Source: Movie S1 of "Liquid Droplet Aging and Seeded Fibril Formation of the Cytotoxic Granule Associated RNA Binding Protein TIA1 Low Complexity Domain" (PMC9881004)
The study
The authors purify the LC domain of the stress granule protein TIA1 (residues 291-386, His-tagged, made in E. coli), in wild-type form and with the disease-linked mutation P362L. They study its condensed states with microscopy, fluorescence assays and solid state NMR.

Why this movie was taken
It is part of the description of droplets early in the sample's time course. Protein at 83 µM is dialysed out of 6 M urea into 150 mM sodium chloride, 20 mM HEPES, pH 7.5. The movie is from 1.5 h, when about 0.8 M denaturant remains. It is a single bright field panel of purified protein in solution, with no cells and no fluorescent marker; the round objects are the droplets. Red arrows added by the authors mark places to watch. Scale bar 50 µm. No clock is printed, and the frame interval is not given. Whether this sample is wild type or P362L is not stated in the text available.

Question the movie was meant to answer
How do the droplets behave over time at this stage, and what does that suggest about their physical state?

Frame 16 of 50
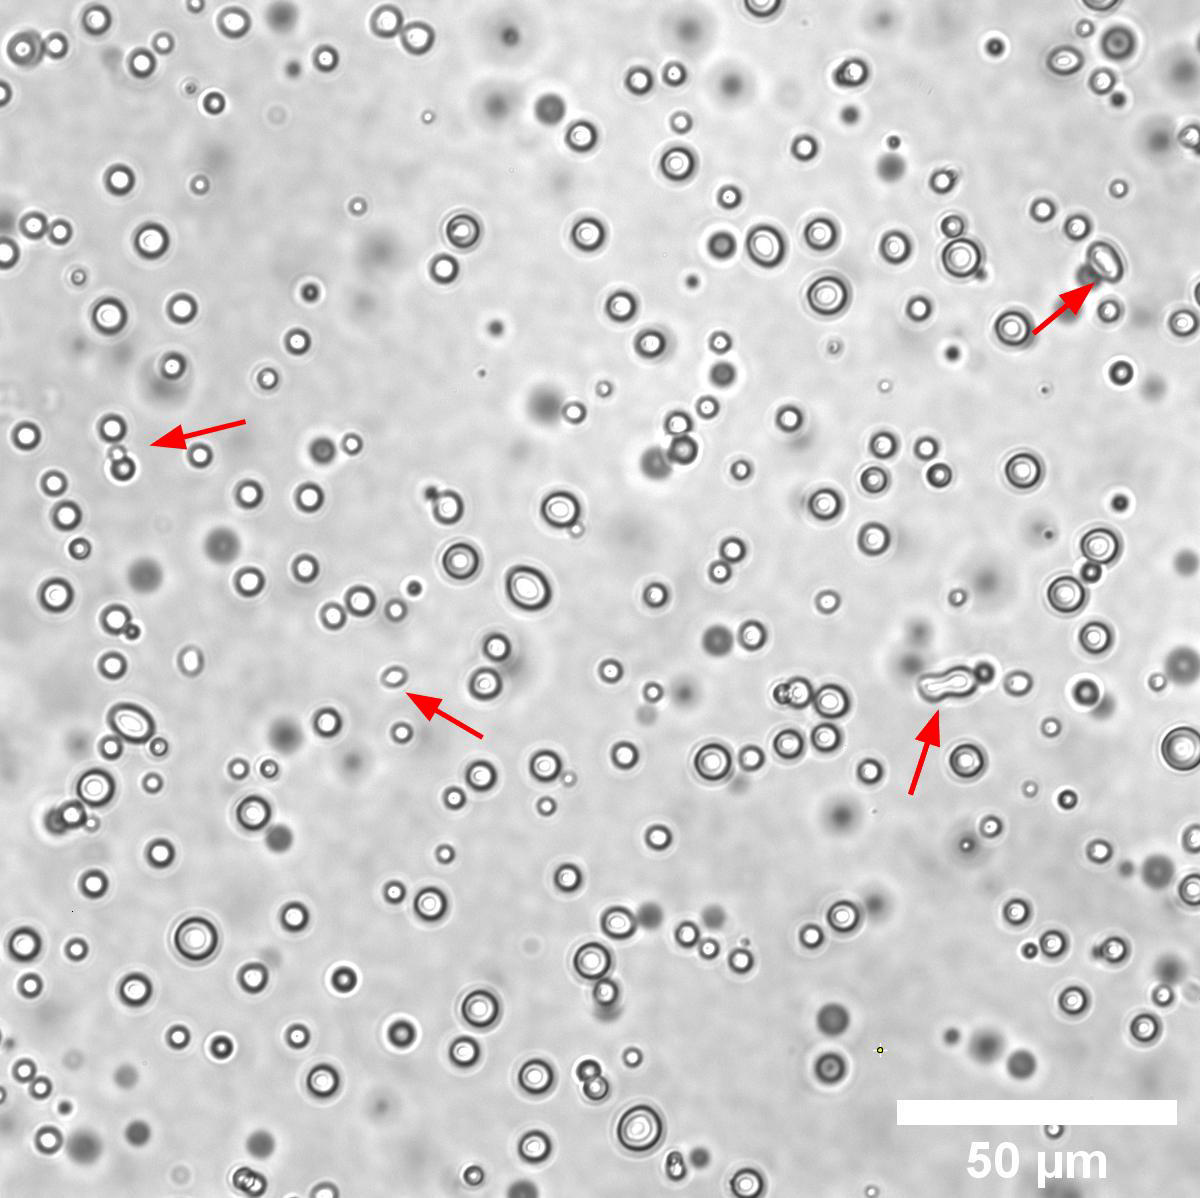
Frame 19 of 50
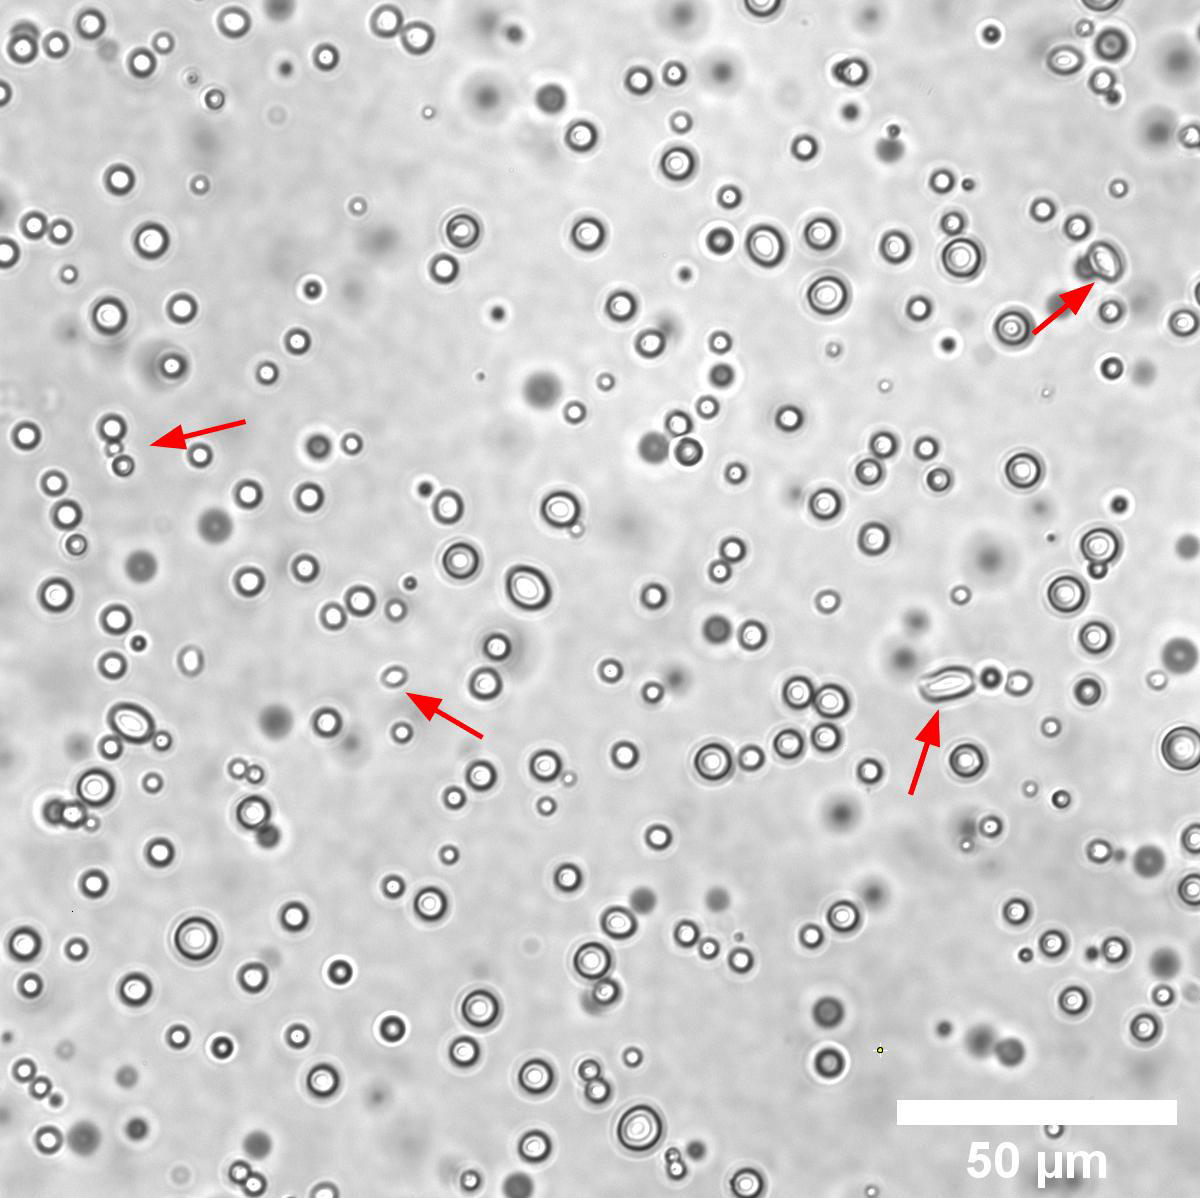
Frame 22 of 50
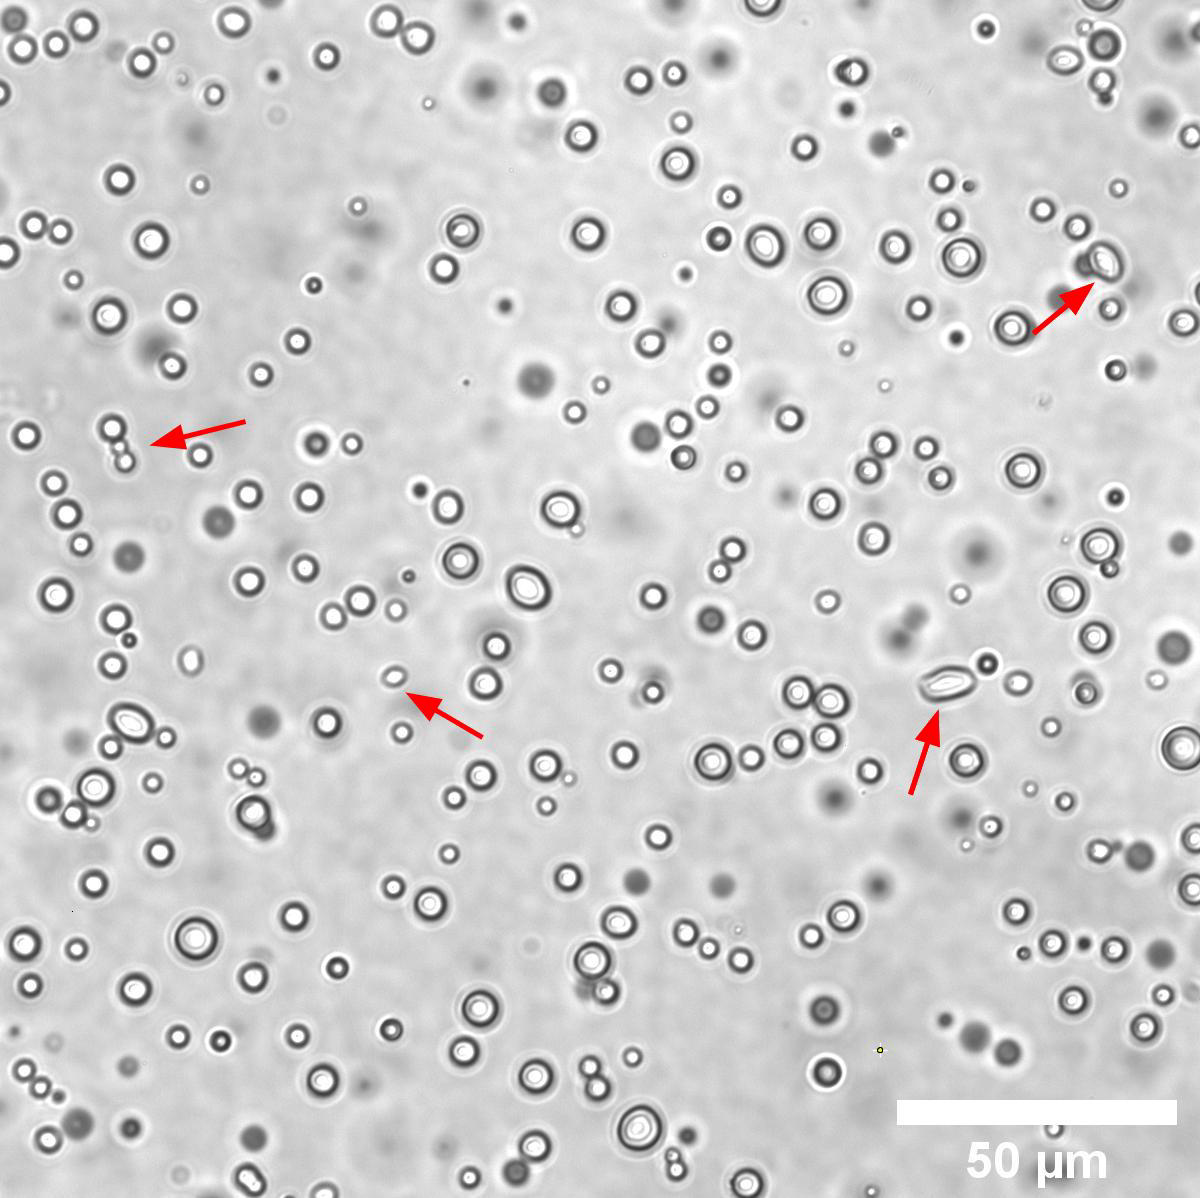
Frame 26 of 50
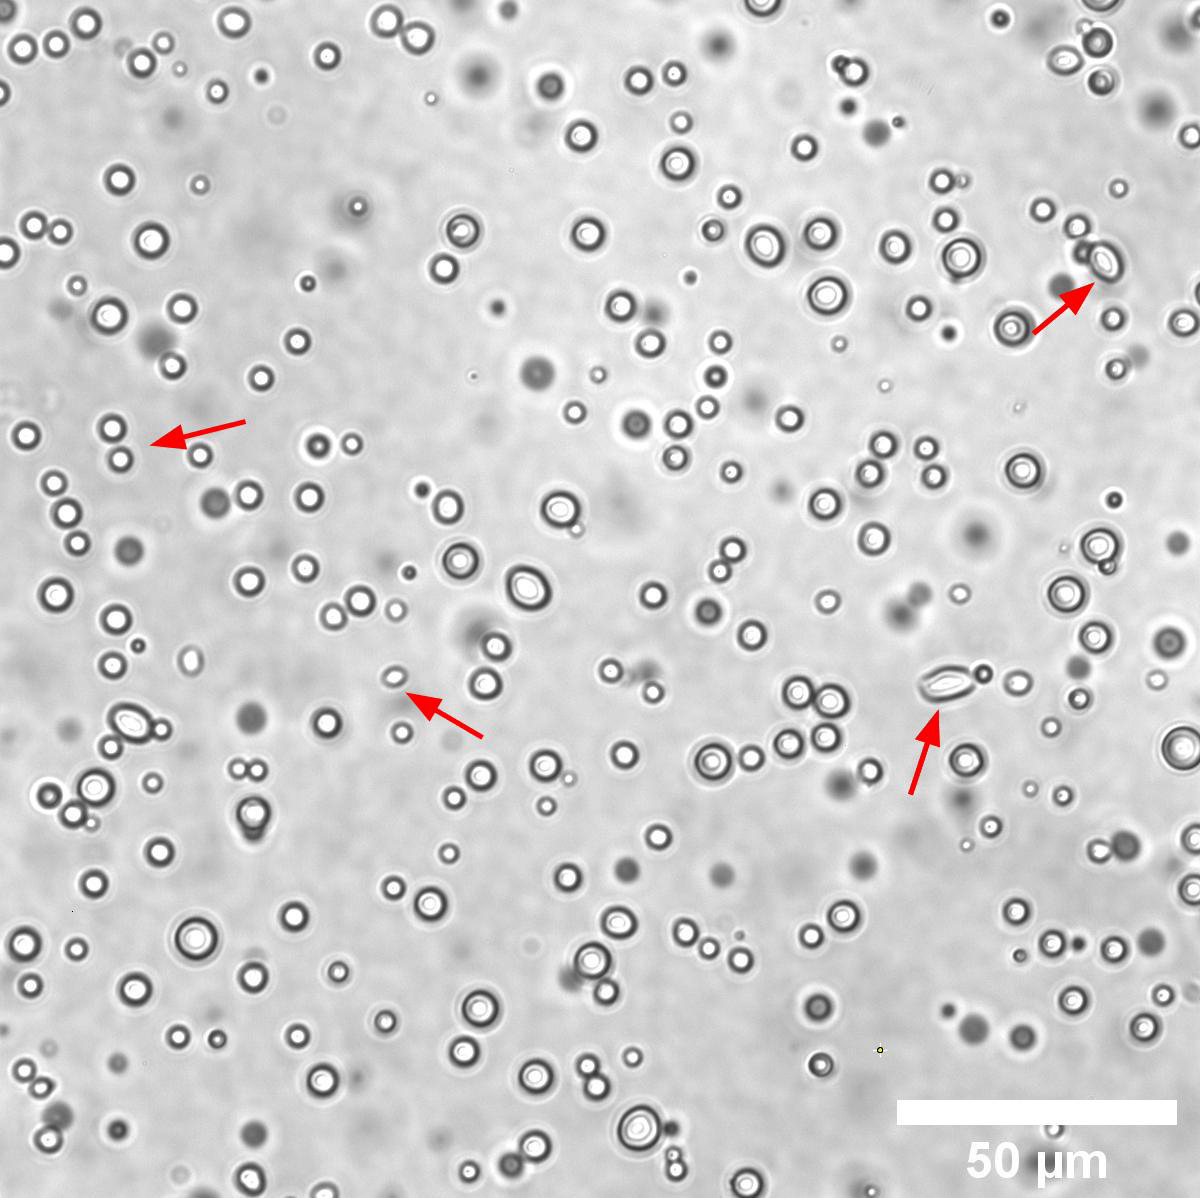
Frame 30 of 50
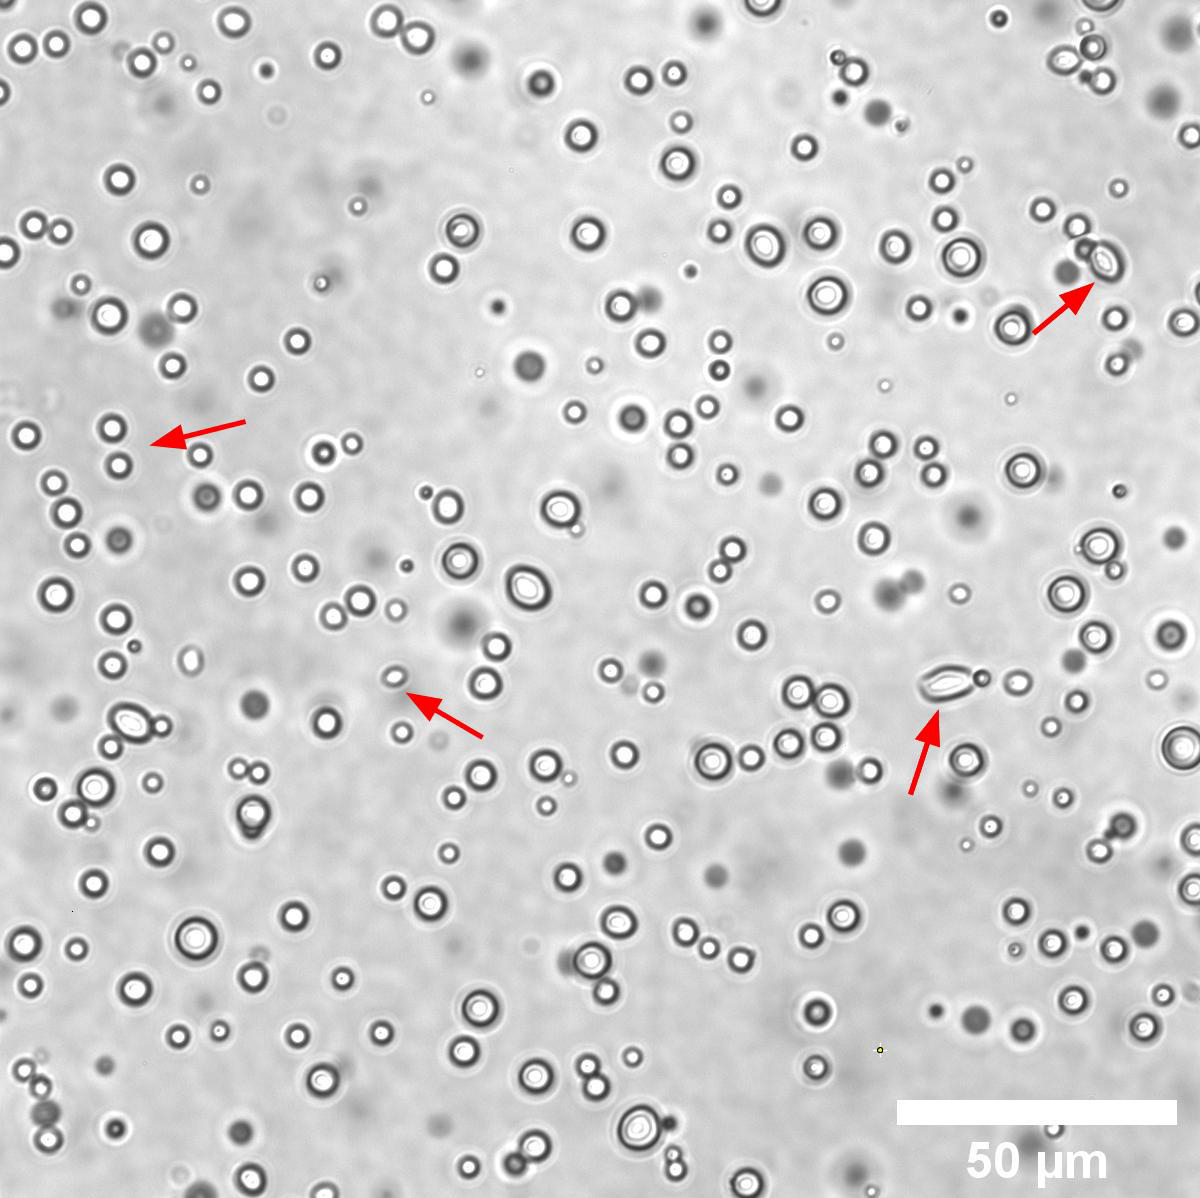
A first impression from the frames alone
Fused droplets fill the neck, then stop relaxing with their ends fixed. The lower-right pair fills its neck over frames 16-19 (waist about 3.8 to 5 µm) and then stays about 10 µm long to frame 50, close to the end-to-end length of the pair before it joined. The upper-right and tiny products also stay oval. A simple free liquid drop should go on to round up. Arrest of even the tiny product argues against size-limited viscous relaxation, since small droplets should relax fastest. Inference: the ends are pinned to the floor while the unattached neck can still flow. A yield stress, or an elastic network forming after the neck fills, would look similar.

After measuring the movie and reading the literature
Stuck droplets fuse but may not round up
Three merging pairs of TIA1 droplets filled their join within one to three seconds and then stayed oval for about half a minute, while three other pairs in the same movie, each with a partner that was still drifting, became round, which suggests but does not prove that sticking to the glass, not stiffening of the protein, holds the ovals.

Fusion followed by rounding is the usual sign that a protein droplet is liquid, and merged ovals are often read as gelling. This movie shows both outcomes. What it lacks is any direct look at the contact with the glass: no side view, photobleaching, coated slide or suspended fusion. The cause of the ovals is therefore inferred.

The observation holds in 3 of 3 named pairs. The lower-right pair fills its neck in frames 16-19 and then keeps a length of 9.78 ± 0.11 µm, with no measurable shortening to frame 50; the upper-right and tiny products stay near aspect ratios 1.4 and 1.3. The supplement gives 1 s per frame and wild-type protein. Two corrections are needed. The ends are not wholly fixed, since products are about 8, 10 and 21% shorter than the touching pairs. Arrest may not be complete, since the lower-right and tiny ovals widen very slowly and one older oval drifts from 1.34 to 1.26.

Against these stand three other side-by-side fusions, 3 of 3 of which became round. The authors' left pair, both members drifting, went from aspect ratio 1.31 to 1.01 in one second. A droplet that joined a resting host at frame 44 gave a round product centred on that host. A third pair rounded by eye. The left and third pairs are close in size to the tiny pair, whose members were both at rest and whose product stayed oval. A property of the protein alone should not divide pairs of one size in this way. Attachment would, if two footprints hold an oval and one or none lets it round.

The sorting is imperfect. Only the tiny pair had both partners clearly at rest. The upper-right lower partner moved about 4 px in the 5 s before fusion, and still gave an oval; the lower-right partner also shifted shortly before. Both larger similar-sized pairs were oval, so a yield stress that spares small droplets is excluded only by the one tiny pair. I put pinning at about 72% and gelling or hardening, including hardening at the glass, at 18%.

The paper reports the fusion and infers mobile protein, which the rounding events support. Figures 3 and S7 show mostly round droplets, and the passages read do not mention the ovals. Glass adhesion that distorts condensate measurements is known (PMC11145189). What remains is a small within-movie comparison, useful as a caution: ovals on an apparently uncoated slide do not by themselves show gelation.

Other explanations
1) Gelation, yield stress or an elastic network in the droplet, including older or glass-hardened resting droplets; about 18%. For: the two largest pairs stayed oval, which a yield stress would favour, and one of them had a creeping partner. Against: the tiny pair stayed oval although two pairs of about its size rounded (1 against 2), and a resting host absorbed a droplet and was round again. Photobleaching is the missing test. 
2) Slow viscous relaxation or contact-line creep seen over too short a time; about 5%. For: slow widening and the AR drift of one older oval. Against: length slopes of the lower-right and tiny products are zero within error over 28 s after neck filling in 1-3 s. 
3) Shape held by touching neighbours; about 3%. The tiny oval and older oval A have none; upper right does. 
4) Optical, drift or fitting artefact; about 2%. Drift is below 0.2 px and the same code returns AR 1.00-1.03 for most frames of the left product after frame 26, though one frame (30) gave 1.12.

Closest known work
Nearest: PMC11145189 (opened). Same: condensates adhere to and spread on poorly passivated glass, adhesion can alter apparent material properties, immobilised condensates coalesce less, and fusion is judged by aspect ratio falling to 1. Differs: other proteins, and the passages read do not show lasting ovals beside rounding fusions in one field. What is left as new is only that small within-movie comparison for TIA1 (3 oval, 3 round). 
PMC8514506 (opened): trapped and settled viscoelastic droplets; passages read do not describe glass-held ovals. 
PMC11788481 (opened): simulated kinetic arrest by slow sticker exchange, the bulk rival. 
PMC9706566 (opened): polyA RNA droplets become spherical on treated glass despite slow internal motion. 
PMC11736840 and PMC12636018 (abstracts only): partial coalescence of emulsions from interfacial or bulk solid-like behaviour.

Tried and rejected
Threshold-and-fill segmentation failed on open rims and touching neighbours. A first ellipse routine gave no output. Fits to older ovals and a round control in a check had wrong centres; the ovals were redone in a check. A loose automatic merger search gave 1,215 false candidates; a stricter one gave 23, mostly changes inside single droplets, with two new side-by-side fusions confirmed by eye. It missed at least the tiny and left events (it excluded cores close to arrows and tight pairs), so the census is incomplete. Fits in a check to the (36,1091) product and two 'static' comparison droplets were contaminated or badly centred and are not used. A small droplet that merged onto the left upper host (frames 8-15) overlapped it in depth and is not counted, although the host was at AR 1.04 by frame 15. First crops were misplaced.

